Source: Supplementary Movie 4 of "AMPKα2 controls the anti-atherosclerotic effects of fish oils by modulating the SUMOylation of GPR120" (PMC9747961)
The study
The authors ask why fish oils do not protect everyone from atherosclerosis. They use mice lacking AMPKα2, vascular smooth muscle cells cultured from mouse aortas, and patient samples, and they study GPR120, a cell-surface receptor for omega-3 fatty acids such as DHA.

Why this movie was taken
It is one of a pair comparing normal GPR120 with a mutant in which lysine 32 is changed to arginine (K32R). This one shows the normal (wild-type) receptor. Primary vascular smooth muscle cells from AMPKα2-knockout mice were transfected with wild-type GPR120 fused to tGFP (green, reports where the receptor is) and treated with DHA. Single panel, live time-lapse imaging; no other marker is shown. About 120 frames, roughly 30 s apart; the printed clock runs from 0:00:00 to 0:59:32. Scale bar 10 µm. The exact moment of DHA addition relative to the first frame is not stated.

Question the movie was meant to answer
Does the distribution of wild-type GPR120-tGFP within AMPKα2-knockout cells change during about an hour of DHA treatment, and if so, how?

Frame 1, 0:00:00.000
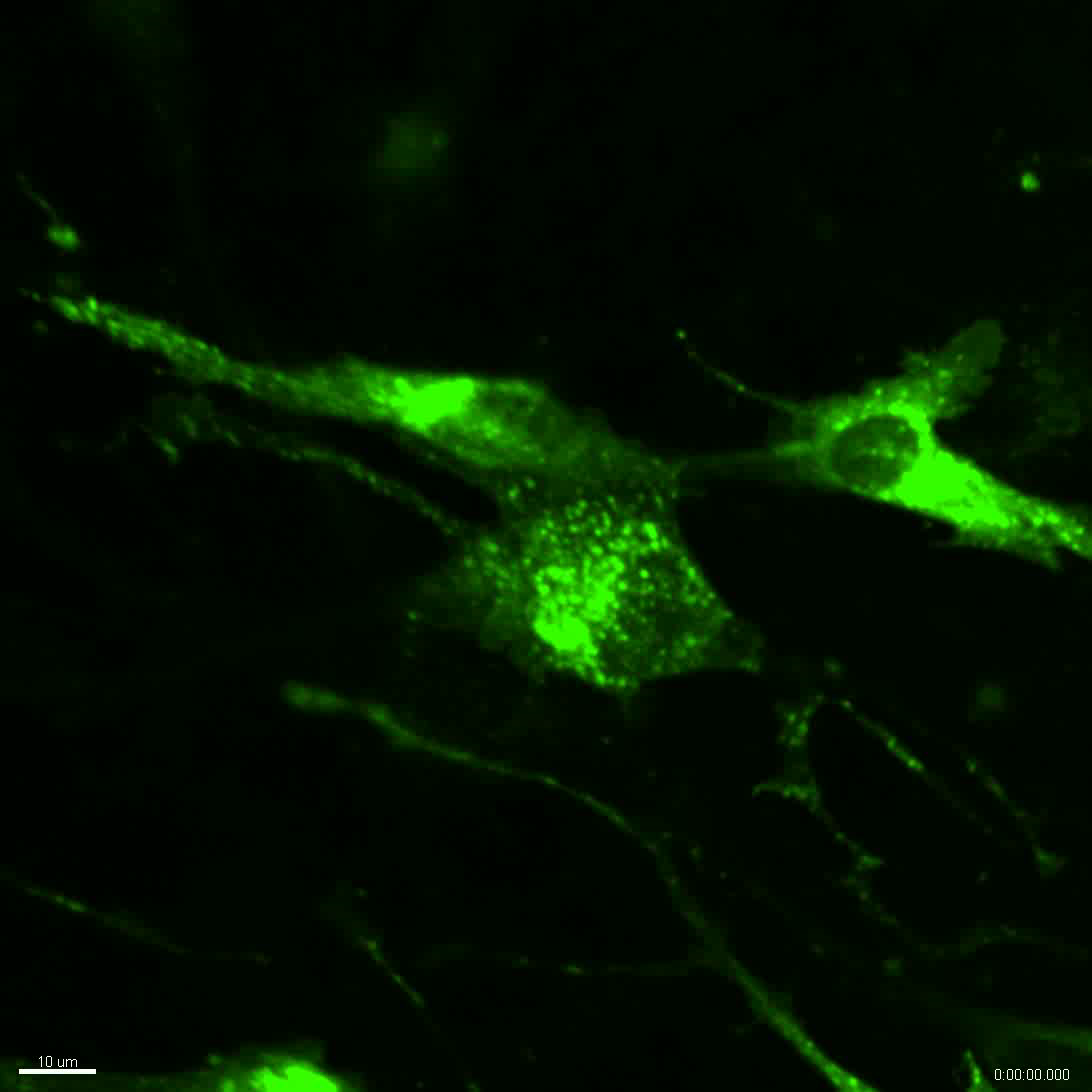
These are vascular smooth muscle cells from AMPKα2-knockout mouse aortas, expressing wild-type GPR120-tGFP, so the signal follows the receptor itself. GPR120 is a G-protein-coupled receptor made in the ER, processed in the Golgi and delivered to the plasma membrane, where it can meet omega-3 fatty acids. In other cell types, agonists engage Gq and β-arrestin (PMC5716539), and the receptor moves from the surface into endosomes (PMC12727528). The experiment asks where the receptor goes during an hour with DHA when AMPKα2 is missing.

At the first frame much of the receptor is already inside the cells. The central, polygonal cell holds it in many separate puncta, probably endosomes or lysosomes, around a dense cluster. Its elongated neighbour has one compact patch, probably Golgi or a recycling compartment, with a few spots beside it in an ER-like haze. The cell to the right packs receptor beside a nucleus that largely excludes it, and carries many more puncta along the arm beyond. Thin processes also carry receptor. No cell shows a sharp, continuous bright rim, though dim surface receptor could be missed. Because DHA timing is unknown, this could reflect early internalization, but constitutive trafficking or overexpression would do too: transfected GPR120 is mostly intracellular at rest in adipocytes and mostly at the surface in HEK293 cells (PMC12727528).

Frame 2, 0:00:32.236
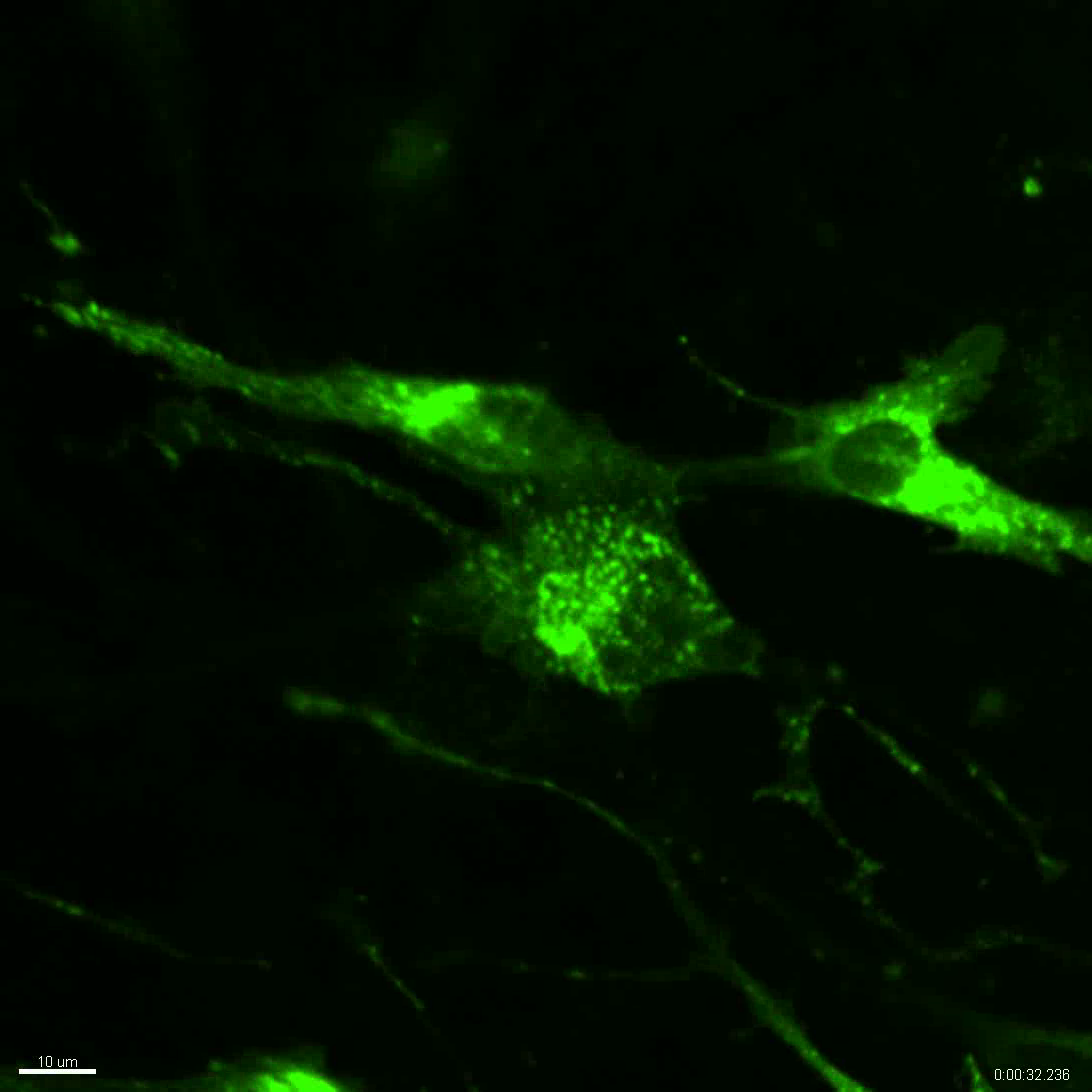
Receptor-bearing compartments stay in place as a population over this half minute, with no net movement of GPR120-tGFP toward or away from the cell surface. The central cell keeps its dense cluster and surrounding puncta. Individual spots have changed their local arrangement, as expected if endosomes or lysosomes are jostling and making short runs along microtubules, but 30 s sampling is too sparse to match most of them or assign a direction.

A puncta-poor area beside the cluster now stands out, probably the nucleus, which would make the cluster juxtanuclear, where Golgi, recycling endosomes and lysosomes commonly gather. In the elongated neighbour, the compact patch looks slightly narrower and a few spots are clearer within the haze, so that cell probably holds some vesicular receptor too. The whole field shifts slightly together, so a small focus change could explain these differences; they are not yet evidence of a DHA response.

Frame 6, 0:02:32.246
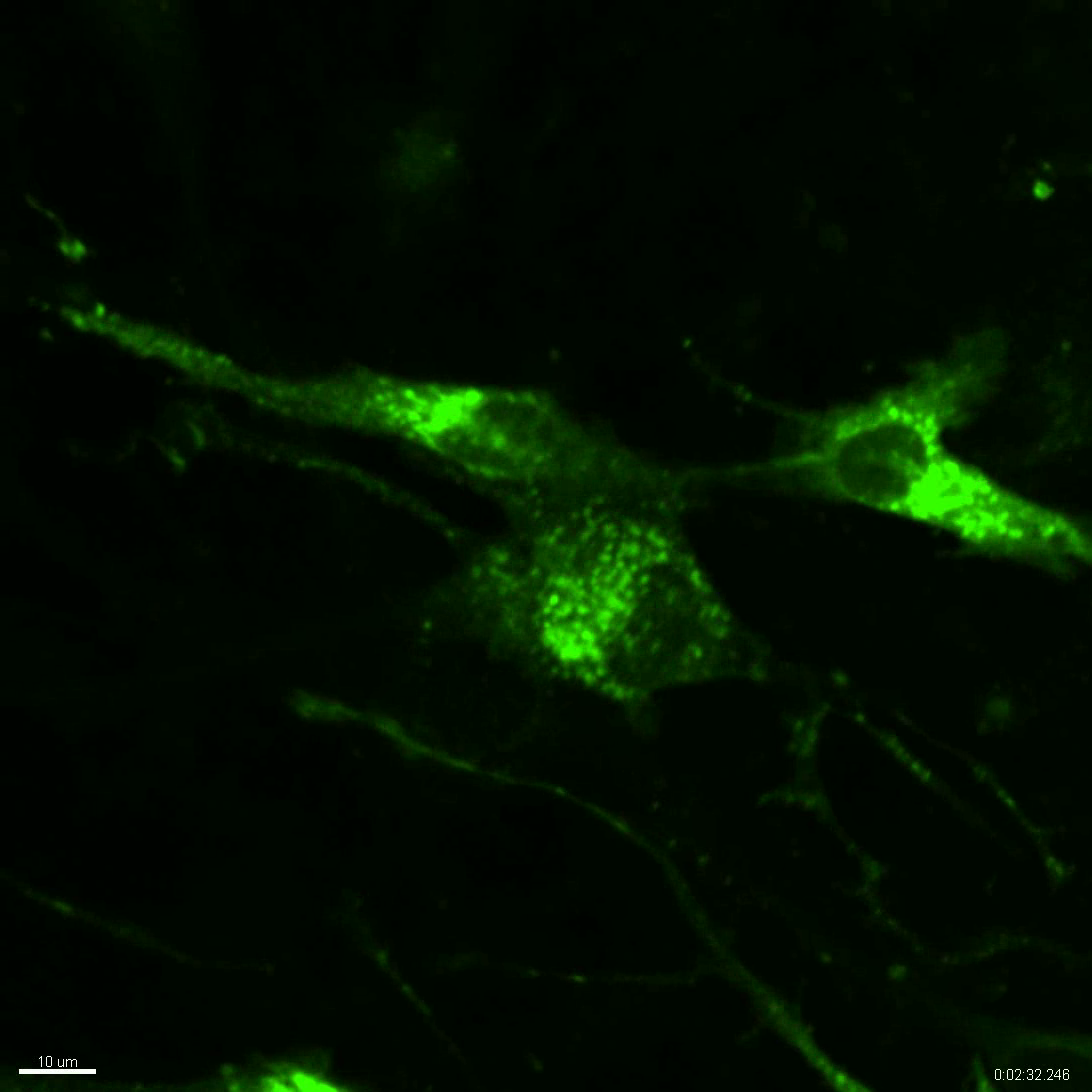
GPR120-tGFP stays in internal, juxtanuclear stores over these two minutes, but those stores now look more like crowds of separate vesicles than solid masses. In the central cell, the dense cluster gradually resolves into packed puncta on one side of a clearer, puncta-poor nucleus. In the elongated neighbour, discrete spots stand out from the compact patch on its side away from the nucleus, whose outline now shows. The patch in the right-hand cell also becomes grainier, and the puncta in its arm stay distinct. All three cells therefore hold vesicular receptor, probably endosomes or lysosomes beside a Golgi or recycling compartment.

Vesicles could be budding or dispersing from these stores, perhaps in response to DHA. However, receptor signal falls by roughly 20 to 45% everywhere, including in thin processes, separate cells and shed membrane, and the brightest stores drop out of saturation. Bleaching or a focus change is therefore probably unmasking puncta that were already there. The puncta do not spread toward the cell edge, and no bright surface rim forms, so net export to the plasma membrane is not evident.

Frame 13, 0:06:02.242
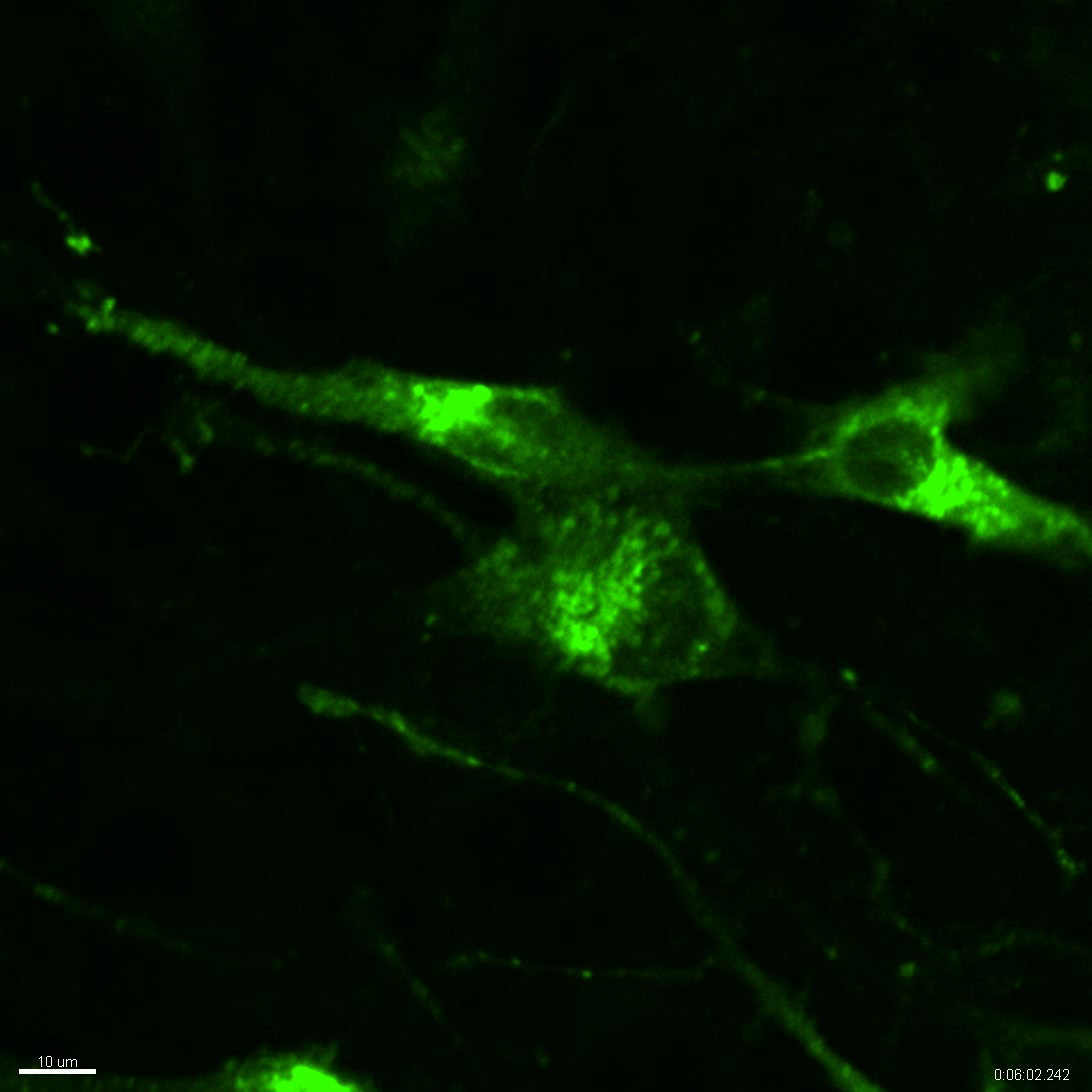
GPR120-tGFP stays bright beside the nuclei but begins to thin out farther away. In the right-hand cell, the outer limit of the bright store draws in by roughly 5 µm toward the nucleus as some puncta in the arm beyond it fade, and a few fine spots appear over the side of the nucleus facing the store. Inward movement of endosomes along microtubules would produce this, but puncta that lose receptor or leave the focal plane would look the same.

In the central cell, scattered puncta grow less distinct, and round puncta give way to short, slanted streaks over a smoother haze. Endosomes might be extending tubules, as happens when receptors are sorted for recycling, but a similar slant in the neighbour's process makes motion blur as likely. In the elongated neighbour, the spots beside the juxtanuclear patch have become less distinct and the patch looks compact again, so vesicles may have clustered back or lost focus. Short lines along some margins are too faint and patchy to show delivery to the plasma membrane. Receptor is consolidating inward, if anything, but a response to DHA cannot yet be told from focus.

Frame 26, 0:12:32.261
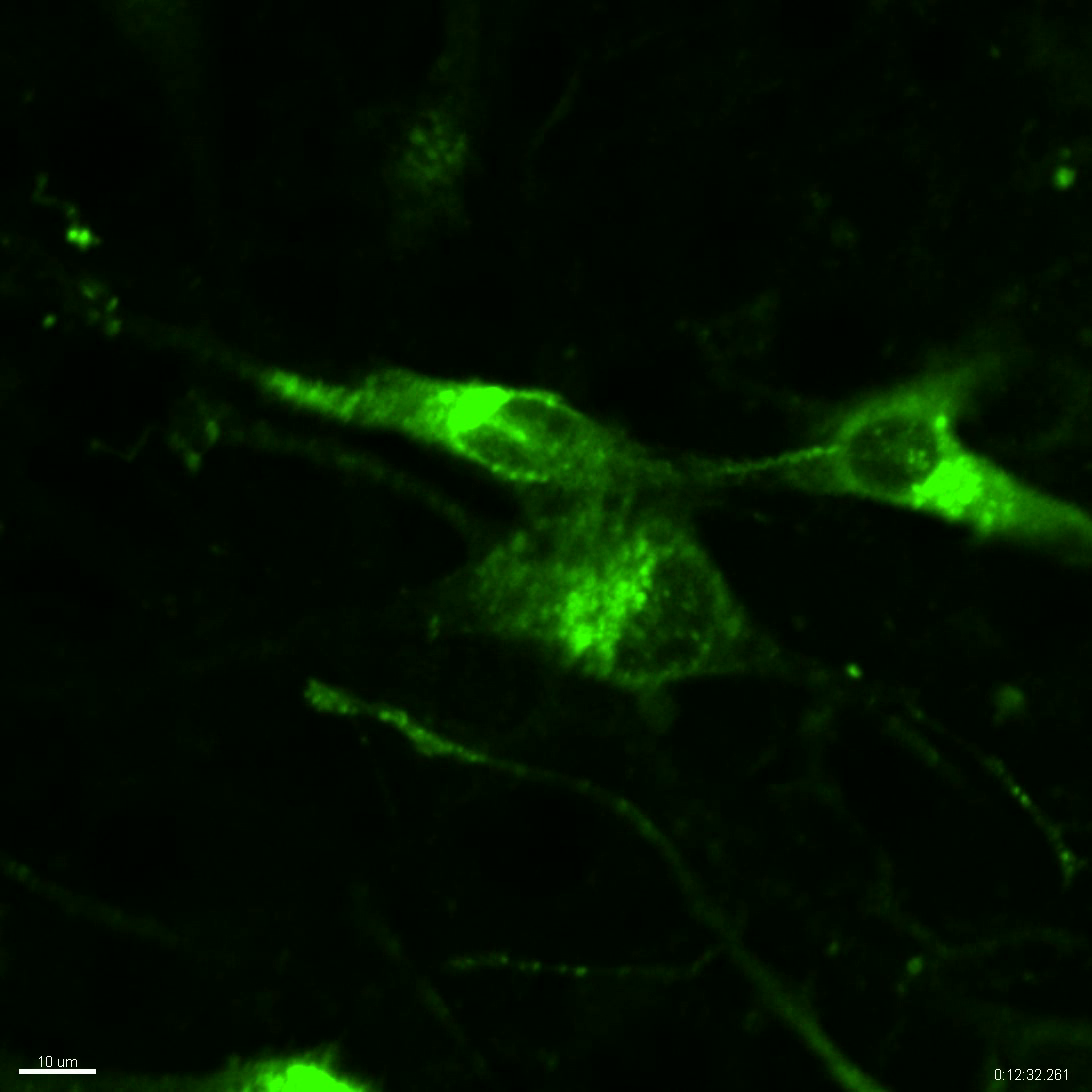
The elongated cell pulls in its long tail, carrying GPR120-tGFP toward the cell body. The process holds nearly still until about 8.5 minutes, then its end lets go and withdraws roughly 20 µm by 12.5 minutes at a nearly constant 4 to 5 µm per minute, becoming shorter and denser. Spots at the old tip and a faint trail stay behind, probably membrane left on retraction fibres. Actomyosin contraction with loss of rear adhesion probably drives this. Gq signalling after DHA could promote contraction, but ordinary migration or light stress could too, and only this cell retracts so clearly. Its juxtanuclear patch becomes fuller, probably by compaction, and its nucleus is crisply outlined by receptor, probably in ER or nuclear envelope.

Meanwhile the right-hand cell's arm loses most of its discrete puncta and about a fifth of its signal, leaving haze, while the signal over its nucleus does not fall. Uniform bleaching therefore cannot explain the loss; inward trafficking, receptor turnover or a focus change could. Fine spots over its nucleus become clearer. The central cell likewise keeps a bright cluster against the nucleus while outlying puncta blur. No surface rim forms.

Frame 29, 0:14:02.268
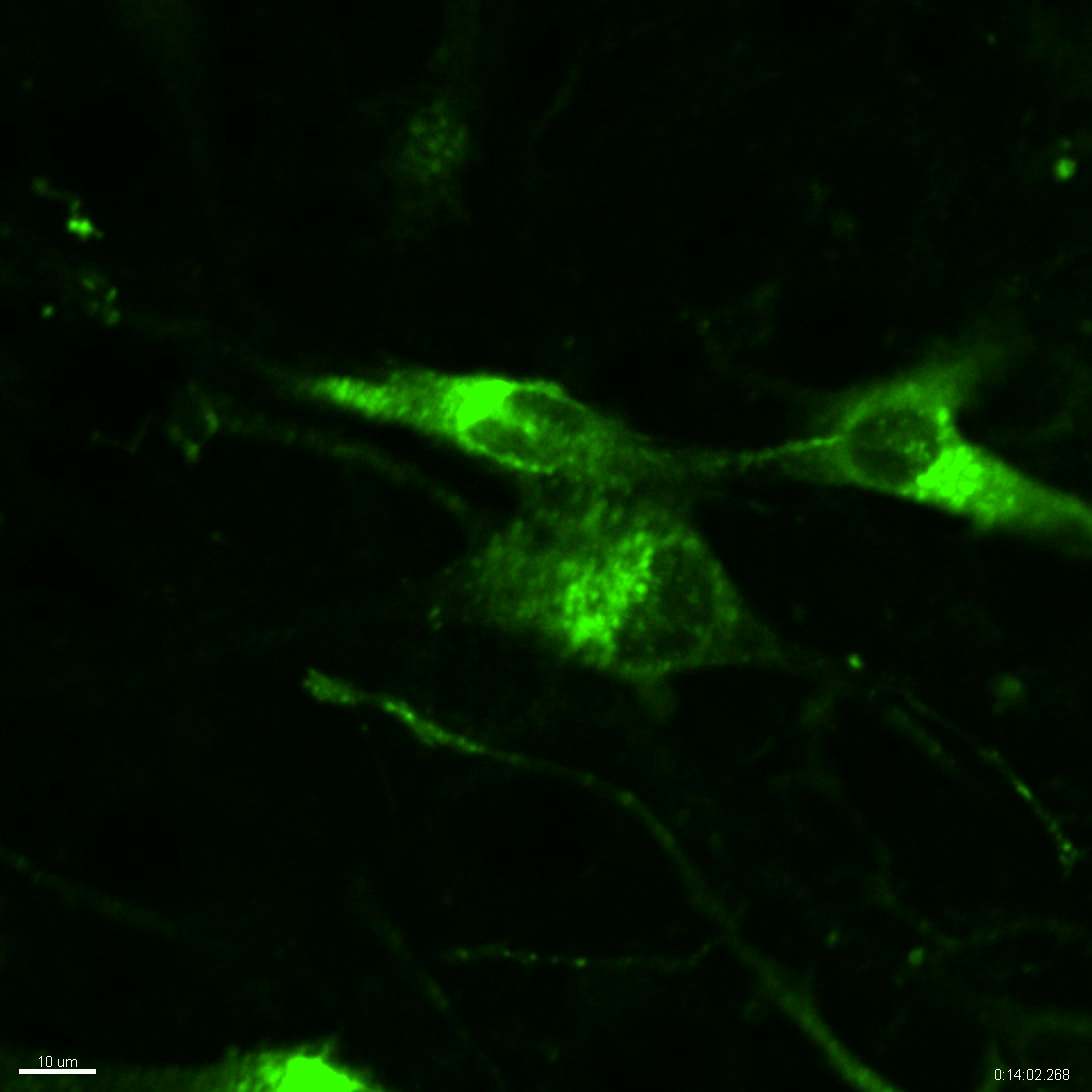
The elongated cell is still hauling in its tail. The receptor-rich end moves another 6 µm or so toward the nucleus in 90 s, somewhat slower than the average during the earlier withdrawal. The nucleus hardly moves, so the cell is shortening from the rear rather than moving forward as a whole. Spots at the old tip stay where they were left, which supports the idea that they are membrane detached from the cell. GPR120-tGFP in the tail is carried in with the shrinking cytoplasm, and the juxtanuclear patch stays dense, as expected from compaction without a new trafficking step.

A receptor-bearing bar crossing this cell's nucleus shortens to a spot. It may be a fold of the nuclear envelope relaxing as tension changes, or a tubule lying over the nucleus; one optical plane cannot separate these. In the right-hand cell, the arm is now a smooth haze with few puncta, little more than half as bright as it was at 2.5 minutes, and receptor is concentrated in the store beside the nucleus. The central cell also keeps its cluster with blurred surroundings. Both neighbours have thus consolidated receptor inward without any shape change, which is compatible with DHA-driven internalization but also with focus drift. No surface rim appears.

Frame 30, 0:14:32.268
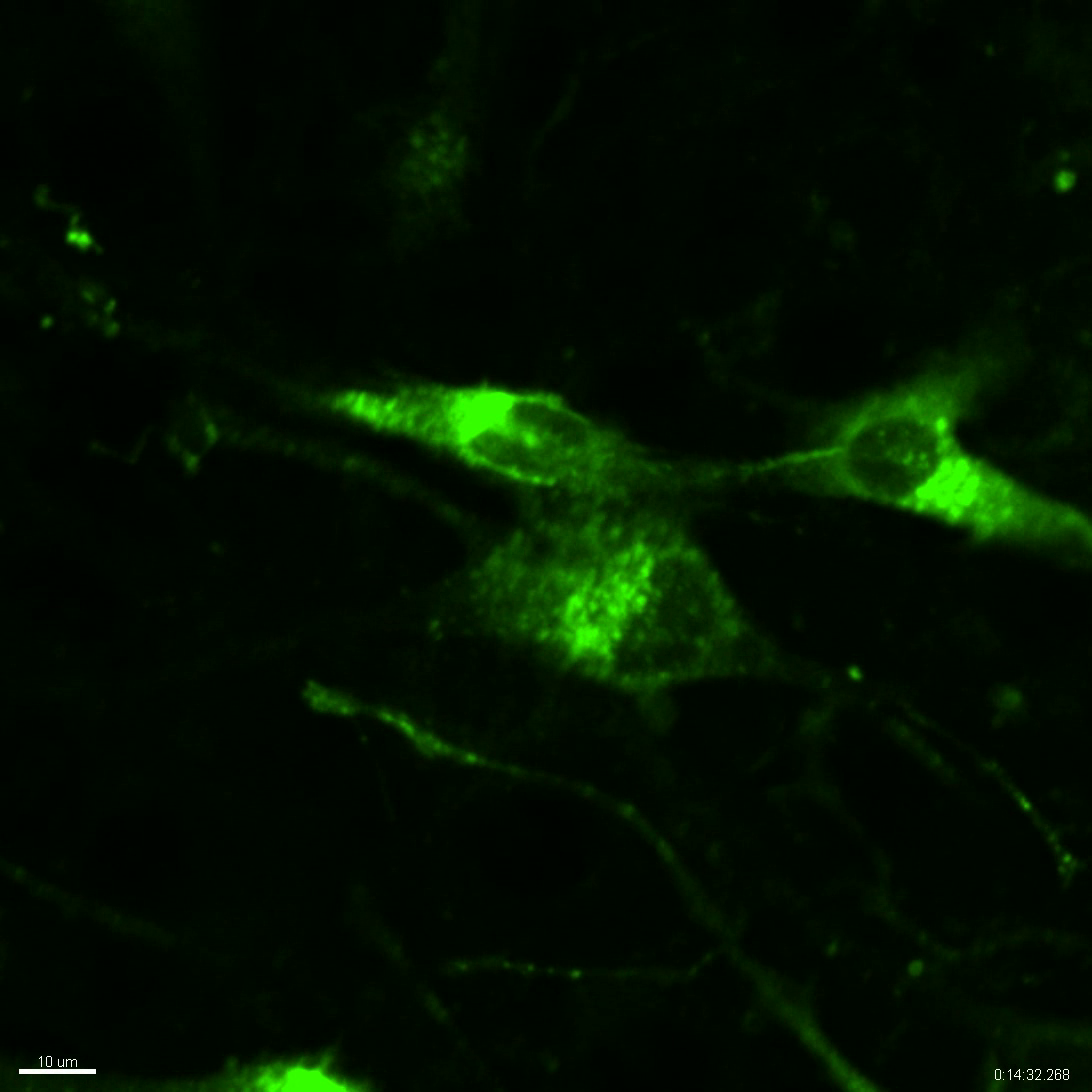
The elongated cell keeps shortening from its rear. Its receptor-rich tail end draws in by another 2 to 3 µm in 30 s, about the pace of the last interval, while the nucleus and juxtanuclear patch hold their place relative to the neighbours. Steady withdrawal fits sustained actomyosin contraction of a tail that has already lost its anchorage, rather than a single elastic recoil, which would slow quickly. GPR120-tGFP in the tail lies in crosswise bands like those already present along the process before it let go, so they probably reflect membrane and vesicles arranged in the process rather than buckling that starts now. The whole field jumps by about 1.5 µm, however, so motion during the scan could add to these bands and explain the tiny spike above the patch.

The receptor spot over the nucleus persists, so the structure has not continued to disappear. The central cell keeps its juxtanuclear puncta, and the right-hand cell its compact store, with no surface rim. Cell shape is changing, but receptor sorting is not visibly changing with it.

